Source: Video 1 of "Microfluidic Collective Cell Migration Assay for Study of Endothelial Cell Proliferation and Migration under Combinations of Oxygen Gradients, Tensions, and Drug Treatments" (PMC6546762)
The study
The authors build a PDMS microfluidic device to follow collective migration and proliferation of human umbilical vein endothelial cells (HUVECs) under different oxygen conditions and drug treatments.

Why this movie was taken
It records the preparation step called cell pattern formation, before any migration assay. HUVECs were seeded in a fibronectin-coated channel, 1 mm wide, and cultured for more than 24 h to confluence. Growth medium enters from the middle inlet (20 µl/min) and trypsin solution from the two side inlets (10 µl/min) for more than 3 min, as side-by-side laminar streams. The protocol then stops the trypsin and raises the medium flow to 1 ml/min for 1 min; whether the movie covers all of this is not stated. No drug or oxygen gradient is described for this step. Images are brightfield phase, greyscale, single panel, with no fluorescent marker. The file opens with a title card. Playback is 10 times real speed; no clock or scale bar is known.

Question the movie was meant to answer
How does the cell layer respond across the channel width during the flow treatment, and is the response the same along the channel?

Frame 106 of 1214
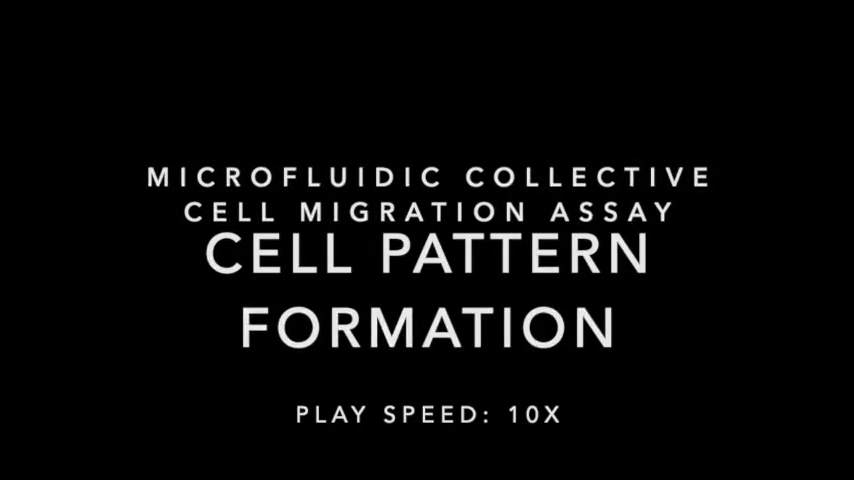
The system is a confluent sheet of human umbilical vein endothelial cells, the cells that line blood vessels, grown on fibronectin in a channel 1 mm wide. In such monolayers, integrins bind each cell to fibronectin and link it to the actin cytoskeleton, which keeps the cell spread against its own contractile tension. VE-cadherin, which needs calcium, joins neighbours at their junctions. Trypsin cuts proteins after lysine and arginine, so it should cleave exposed adhesion proteins and matrix; cells that lose their anchorage normally retract, round up and become easy for flow to carry off.

The experiment sets this chemistry against position. Trypsin runs along both side walls and growth medium down the middle, and in laminar flow the streams mix mainly by diffusion. Serum in the medium, if present, would also inhibit trypsin near the interface. The prediction is that side cells detach while a central strip survives with two free edges, ready to migrate. Because diffusion has longer to act downstream, those edges might blur along the channel.

The layer's present state cannot be judged, since this frame is only the title card, naming pattern formation and 10x playback. Confluence before treatment is known from the protocol, not yet from the movie.

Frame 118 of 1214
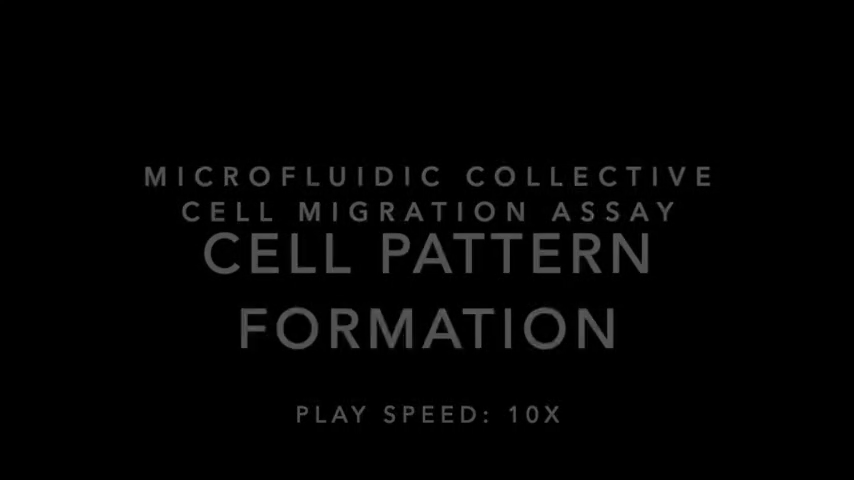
The endothelial layer is still out of view: the title card is only fading toward the first recording, so nothing can yet be said about whether the cells are spread, joined or already retracting. The fade is an edit and carries no information about trypsin exposure; treatment may have begun before the first image of cells, so time zero of the footage need not be time zero of the enzyme.

That makes the first view of cells the baseline to read carefully. If the layer is still intact, cells near the side walls should look as flat and closely joined as those in the middle. If trypsin has already acted, the side cells would probably show gaps at their junctions and bright, phase-refractile rounded bodies, while cells under the medium stream stay flat.

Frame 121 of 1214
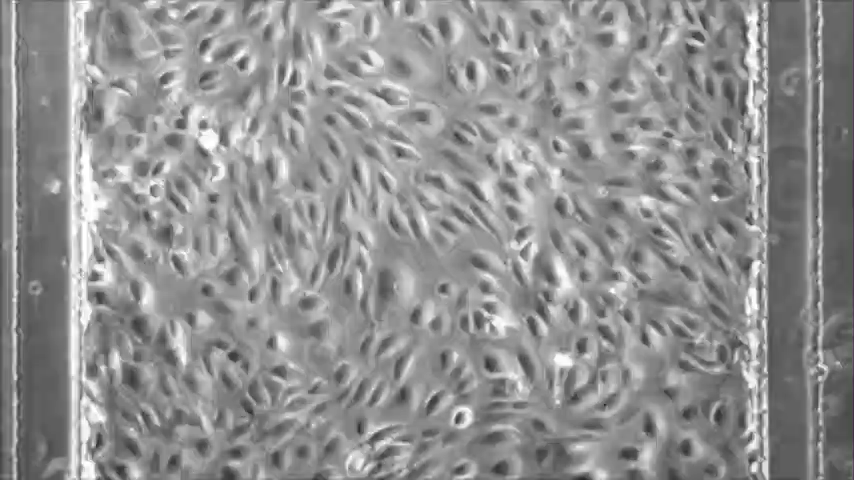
The endothelial sheet is intact and anchored from wall to wall, so this first view of cells supports the confluence stated in the protocol. Flat, elongated cells pack closely beside both side walls as well as under the future medium stream. The grey between their nuclei is probably thin spread cytoplasm, though small gaps cannot be excluded at this resolution. Integrin anchorage and cell-cell junctions therefore probably still hold, and trypsin has either not arrived or not yet acted visibly.

A few rounded, refractile cells sit on or in the layer, including mid-channel. That scatter suits dividing, dying or loosely attached cells better than side-restricted digestion; the cluster near one wall is worth watching, but is not yet a trypsin response.

Neighbours align in patches whose directions differ, rather than all along the channel. Such local order probably reflects crowding; endothelial alignment to flow usually takes many hours of sustained shear.

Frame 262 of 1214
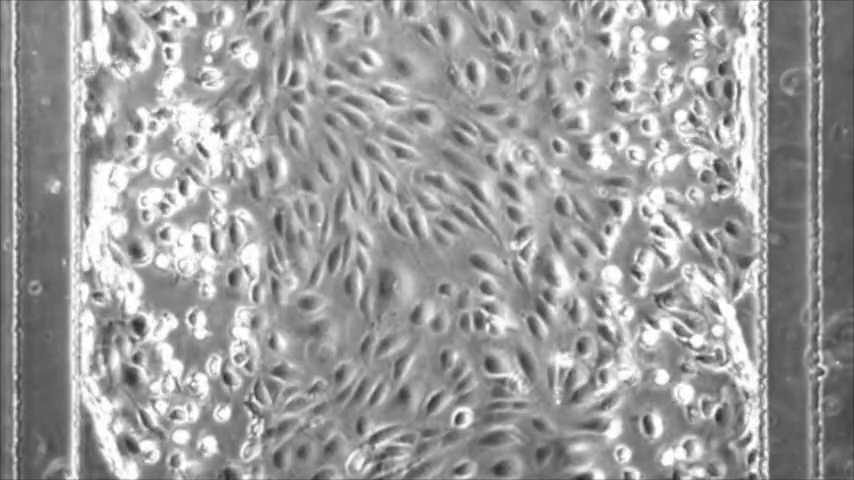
Trypsin is now releasing the endothelial cells along both sides, while the central sheet stays spread. Isolated side cells brighten and round first, then rounding speeds up and bare gaps open between them. Cleaved adhesions and junctions probably no longer resist actomyosin tension, so cells pull in on themselves; acute death is less likely, given the sharp spatial restriction.

Release is uneven within each band: many cells round singly, while some beside the walls remain elongated and joined, and their sheet peels from the wall as a unit. There, cell-wall attachment seems to fail before cell-cell cohesion, perhaps because crowding or slow near-wall flow limits enzyme access. Most rounded cells stay put, so residual tethers probably hold them against this gentle flow.

The surviving strip spans about half the channel, as the 10:20:10 flow split predicts, and its borders run roughly parallel in view, with no clear diffusive blurring. The rounded mid-channel cell persists unchanged, supporting a cause other than trypsin.

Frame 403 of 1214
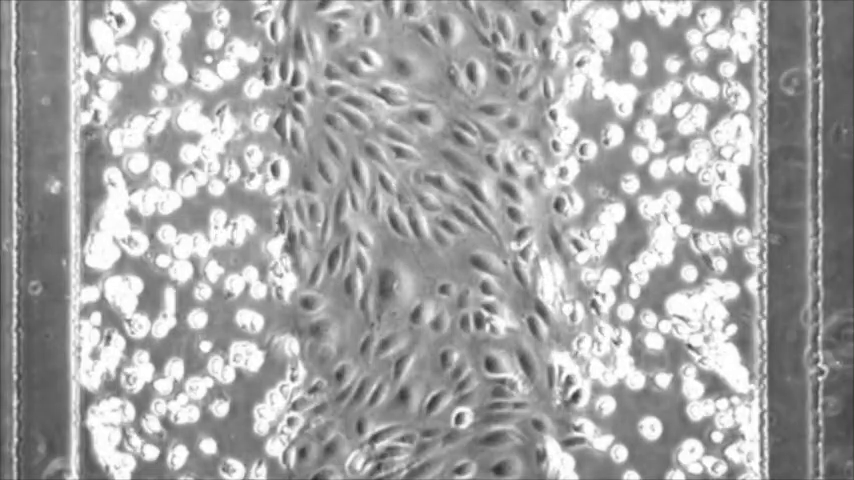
Trypsin digestion is now nearly complete in the side bands: almost every endothelial cell there has rounded, including the wall-side sheets that stayed elongated earlier. Those sheets draw together into compact clumps instead of scattering, so cell-cell cohesion probably outlasts substrate adhesion there. Rounded cells largely hold their positions, which suggests residual tethers remain and that stronger flow will be needed to clear them.

Rounding then advances inward, and the spread strip shrinks from about half to roughly two-fifths of the channel width. The earlier match to the flow split was therefore a passing stage, not the final width. Border cells probably receive diluted or partly inhibited trypsin and release late; faster mid-channel flow narrowing the medium stream, or tension from retracting neighbours, could contribute.

Interior cells keep their shape and arrangement. Both edges still run broadly along the channel, but one is more ragged, with clustered cells lifting beside it, so release is locally uneven without a clear lengthwise trend in this field.

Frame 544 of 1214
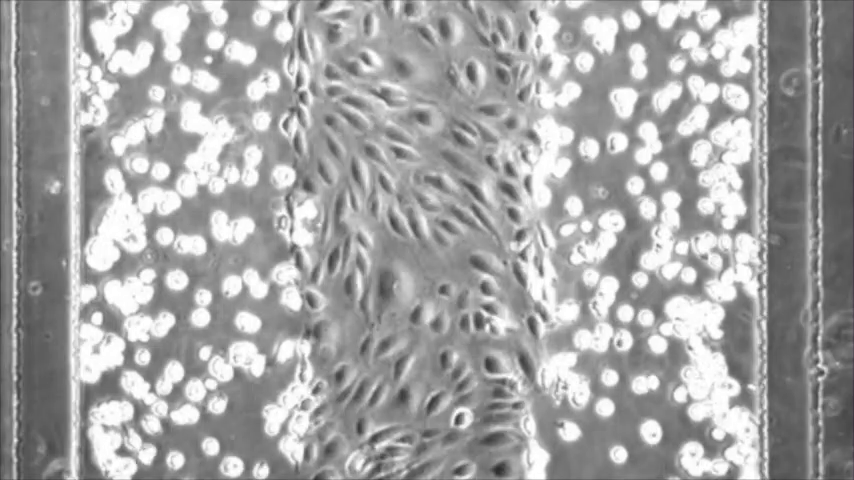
The endothelial strip is now being trimmed at its borders, while trypsin continues to loosen cells already rounded in the side bands. Cells at both edges retract and brighten, narrowing the spread sheet from about two-fifths to slightly over one-third of the channel width. This loss is smaller than over the previous interval, so the edges may be nearing the limit of effective trypsin, where dilution or any serum inhibition would protect adhesions.

The formerly ragged edge becomes straighter as its protruding cells round up and some are carried off. A group beside it slides along the channel and disappears, showing that even gentle flow can remove cells once their tethers fail. Most rounded cells still hold, and the wall-side clump shifts and compacts as a connected mass, again suggesting that cohesion outlasts anchorage.

Interior cells barely change, so losing neighbours has not visibly destabilised the sheet. No consistent lengthwise taper appears in this field.

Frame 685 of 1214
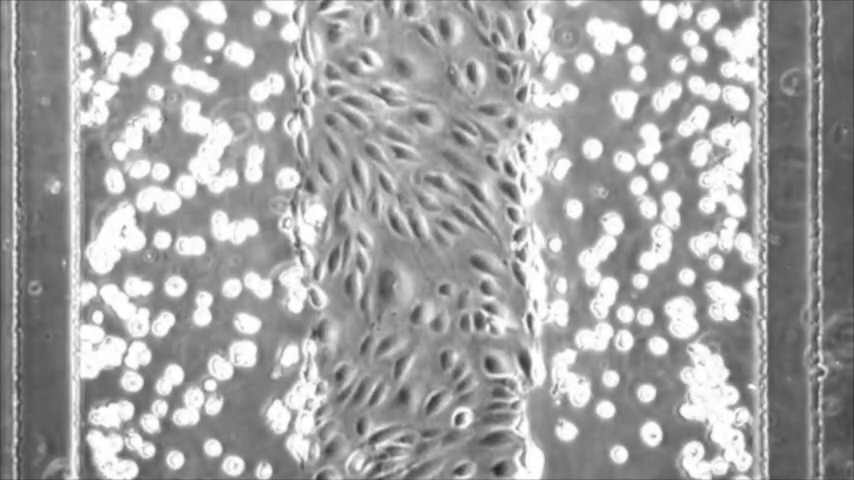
Trypsin is still weakening the endothelial cells' holds on substrate and neighbours, but side-band cells leave only piecemeal. The large wall-side clump first narrows and compacts, then splits late in the interval: a small group stays put while the larger mass shifts along the channel, still joined. This refines my view that cohesion outlasts anchorage, because at this break the cell-cell link gave way while the small group kept its hold. Links probably vary in strength, with drag from the flow breaking the weakest. Another wall-side group gathers into a tighter cluster, and a few cells detach singly. Most rounded cells barely move, so the strong flush has probably not begun.

The spread strip narrows only slightly, to about one-third of the channel. Its outermost cells slim into spindles or round up along both edges, while cells just inside keep their shape. The slowing loss supports a limit to effective trypsin near the medium stream. Both borders remain roughly parallel in this field, which cannot exclude differences farther along the channel.

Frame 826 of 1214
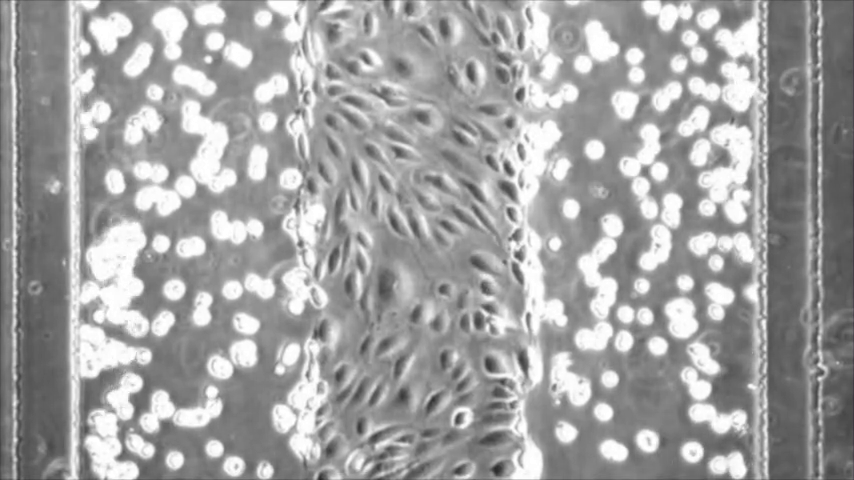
Trypsin has now weakened the wall-side endothelial clumps enough for the gentle flow to drag them away as rafts. The large mass slides along the channel, stretches behind into a narrow neck, and has left the field by the end. It sheds a short trail of single and paired cells that still grip the substrate, so cell-cell links again break where anchorage holds. On the opposite side, another wall-side cluster creeps the same way and compacts, and a freed pair drifts along the wall. This shared direction points to flow drag, not cell migration. Clumps probably go first because they stand taller in the stream and share few anchors, since flow itself should be slowest near walls.

Most single rounded cells stay tethered, so the strong flush has probably not started. The spread strip holds at about one-third of the channel width, strengthening the case for a limit to effective trypsin. Its edges remain roughly parallel in this field.

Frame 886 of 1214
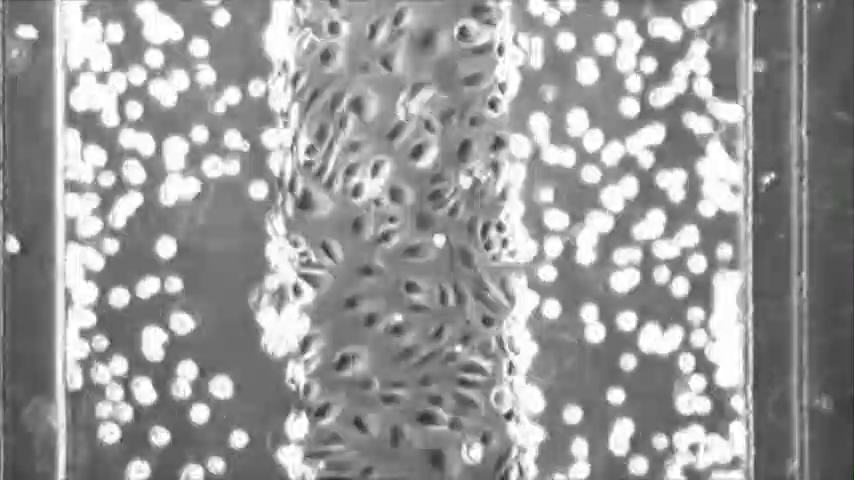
The trypsin response extends along the channel: the view moves up to the inlet junction, returns past the starting place and goes on to a new stretch, and everywhere a continuous strip of spread endothelial cells lies between bands of rounded ones. The strip fills about 30% of the width in the straight stretches and about a third at the junction, where the walls flare and the converging streams probably leave a wider medium zone. Even at the junction the sheet has no large bare patches. Since freed cells have been drifting away from the junction, the new stretch lies downstream. Finding the strip no narrower there argues against strong diffusive blurring over this length, though the far end remains unseen.

Before the move, the wall-side cluster that had been creeping and compacting opposite the first raft's wall breaks loose. It gathers into one mass, then most of it leaves the field within three frames, while a smaller cluster and single cells keep their grip. A detached mass also drifts past one border of the strip without dislodging it. Each wall has thus released a raft in turn. Rounded cells remain abundant everywhere, so the strong flush has probably not cleared them yet.

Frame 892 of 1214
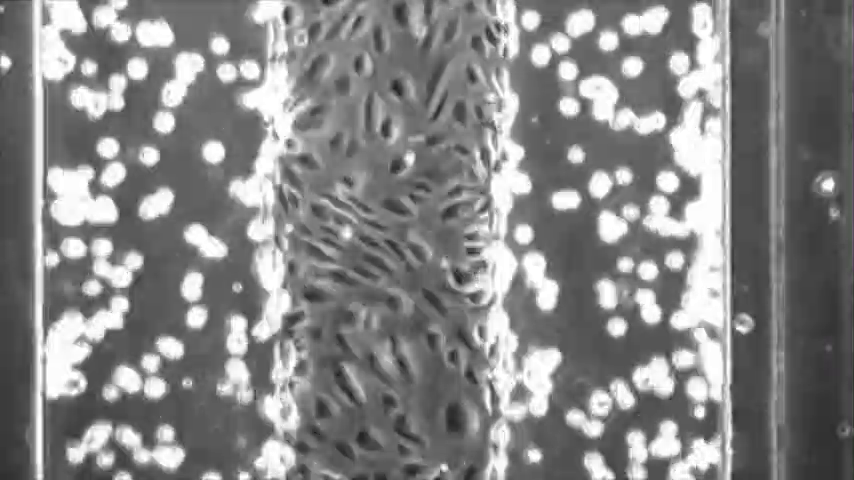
The trypsin boundary holds along yet another stretch of channel: as the view travels, each new field shows spread endothelial cells filling just under a third of the width, flanked by rounded cells on both sides. The strip stays nearly centred, as expected if the two trypsin streams remain balanced. Neither border widens or frays steadily from field to field, further weakening the diffusive-blurring prediction over the length seen. These are new cells, so differences between fields are places, not changes over time.

Inside the strip, cells keep their local alignment, running across the channel in one stretch and obliquely in the next. This suggests that the treatment has preserved the monolayer's existing order, with no sign of flow alignment. At both borders, slender cells lie along the edge beside rounded ones, probably partly detached and pulled narrow by contractile tension after losing outer neighbours. Wall-side clumps and single rounded cells remain, so clearance is still incomplete.

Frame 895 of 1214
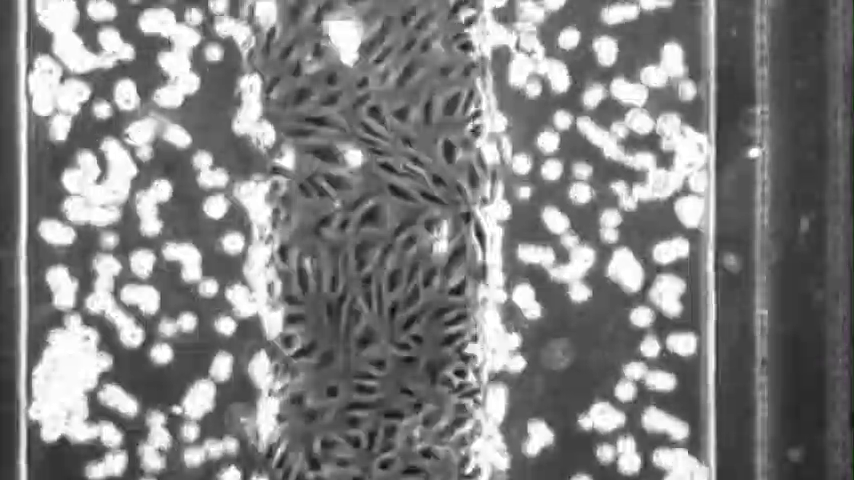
The trypsin boundary is in the same place in this next stretch: spread endothelial cells again fill just under a third of the width, nearly centred between two bands of rounded cells. The sheet here is more tightly packed, with smaller cells curving from oblique to lengthwise alignment, yet the strip is no wider. That suggests enzyme exposure across the channel, more than local crowding, sets where cells let go.

Release varies more beside the walls. The almost continuous wall-side mass of the last stretch gives way here to separate clumps on that side and one large aggregate opposite, while many rounded cells remain joined in pairs and curved chains. Cell-cell links probably survive unevenly, though some wall clumps may already have been swept off. A few bright clusters lie over the otherwise flat strip; they may be loose or redeposited cells, but one view of a new place cannot show their origin.

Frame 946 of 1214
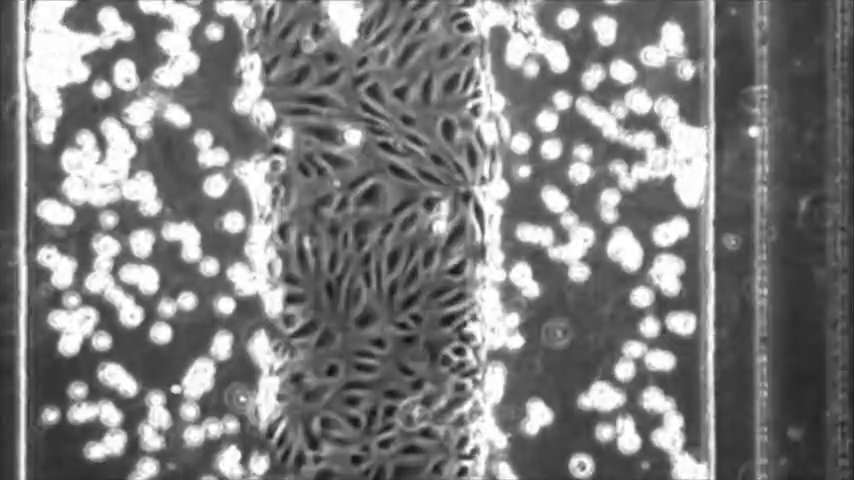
Flow now carries off the wall-side endothelial raft at this fixed place, again by breaking cell-cell links where anchorage is stronger. The raft first stretches slightly downstream, then releases abruptly and slides out along the wall. It leaves a small cluster at its upstream end and a few cells nearby that still grip. Trypsin probably weakened its few remaining tethers until drag exceeded what they could hold; after one broke, the load would pass to the rest, which could explain the sudden release.

Almost as it leaves, another raft appears upstream along the same wall and stalls, perhaps caught on resident tethered cells. Successive rafts can therefore pass one place, so clearance at any spot depends on releases upstream as well as on the cells there. On the opposite wall, the aggregate compacts without leaving.

The spread strip stays just under a third of the channel width with unchanged cell arrangement, and most single rounded cells hold, so the strong flush has probably not begun.

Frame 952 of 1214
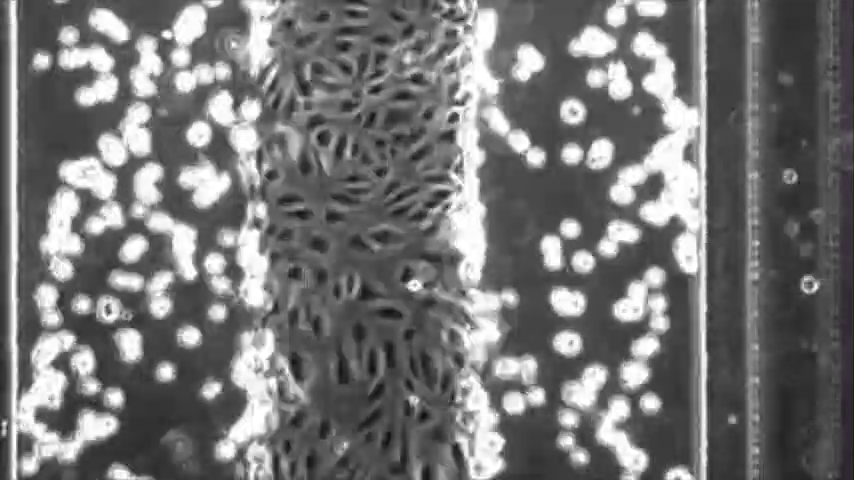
The trypsin boundary holds in the next stretch of channel: as the view travels on, the spread endothelial strip still fills just under a third of the width, between bands of rounded cells. Neither border drifts steadily, so consistent enzyme exposure across the channel still explains the pattern better than progressive diffusive blurring.

Rounded cells that remain in view during the move keep the same pairs and spacing, so they are still held to the substrate. The interval is too short to tell how firmly, but nothing suggests that the strong flush has begun.

Cells in the newly seen part of the strip look somewhat less crowded than in the previous stretch, yet the strip is no wider, which again argues against local density setting its edges. Their alignment turns from crosswise to more lengthwise within this one field, consistent with inherited patches of order. Thick clusters of rounded cells line both borders, probably still joined to one another or to edge cells by incompletely cut links.

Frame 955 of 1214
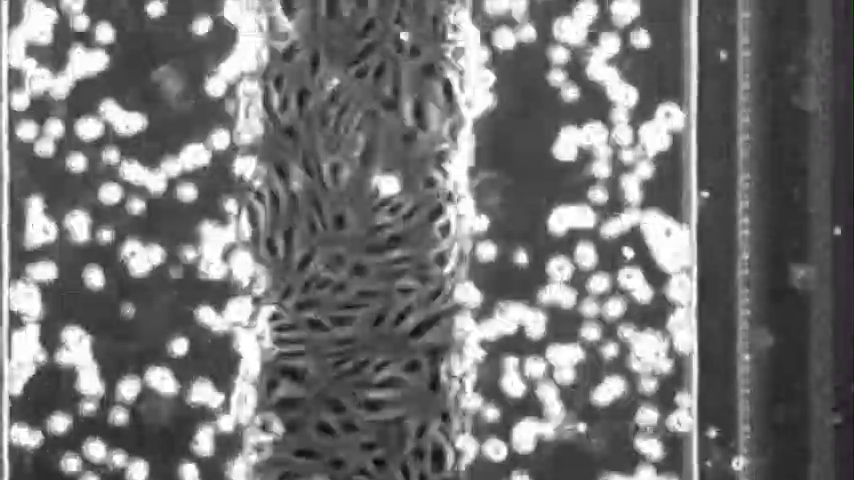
The trypsin boundary holds in this next stretch of channel too: the view has travelled on, and the spread endothelial strip still fills just under a third of the width with no lasting drift of either border. Each new place weakens progressive diffusive blurring a little more, at least over the length seen.

Inside the strip, slender, tightly packed cells turn from lengthwise or oblique to nearly crosswise within a few cell rows. Crosswise neighbours stay spread almost to both edges, so pre-existing cell orientation seems to have little influence on where release stops.

Just outside one border, a nearly bare patch separates the edge from the rounded cells farther out. Cells there may have been carried off, or drawn into border clusters as they rounded while still joined; a single view of this place cannot decide. Rounded cells remain abundant on both sides, singly and in short chains, so clearance is still incomplete here.

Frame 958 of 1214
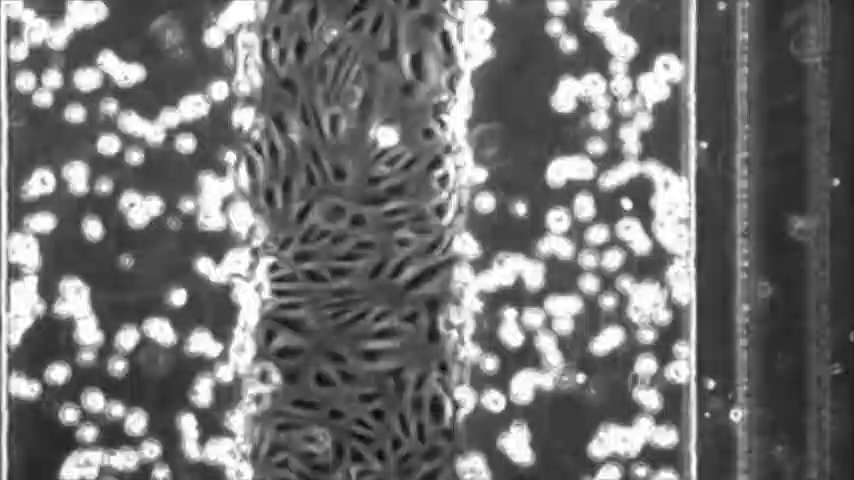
The endothelial pattern does not visibly change over this short interval. The view slides slightly farther along the channel, and the same rounded cells keep their pairs, chains and spacing beside the same strip. They are still held against the gentle flow, with no sign of the strong flush.

The spread strip remains just under a third of the channel width. Its crosswise cells now prove to be a short patch, giving way to oblique and lengthwise neighbours on both sides, while both borders continue past without a step. That supports inherited local order within the sheet, and an edge set by enzyme exposure more than by cell orientation.

The nearly bare patch beside one border stays bare, but its origin is no clearer. Among the bright rounded cells in the opposite band lie a few faint, low-contrast bodies, possibly damaged cells or debris, though lying out of focus could give the same look.

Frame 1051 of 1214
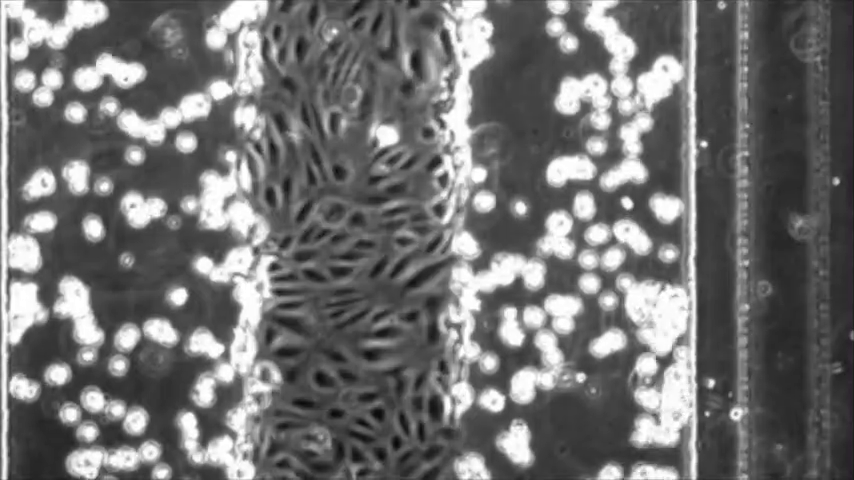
The gentle flow now peels an endothelial raft off the wall, but cells that still grip the substrate stop it. Early in the interval, the curved wall-side mass draws together and slides along the channel, leaving a small group and a single cell behind. Part of it seems to lodge against a tethered cluster, while another mass settles farther along the wall among resident cells. A group beyond them shifts or leaves as the masses arrive, perhaps pushed. The new aggregates then barely move, although the farther one becomes longer and narrower along the wall by the end, probably yielding to drag.

This catching supports my guess about the raft that stalled earlier: unevenly cut anchors can delay clearance as well as split rafts. Most single rounded cells hold, and few are lost, so the strong flush has probably not begun. The spread strip keeps its width and cell arrangement, suggesting enzyme exposure there remains below the level needed for release.

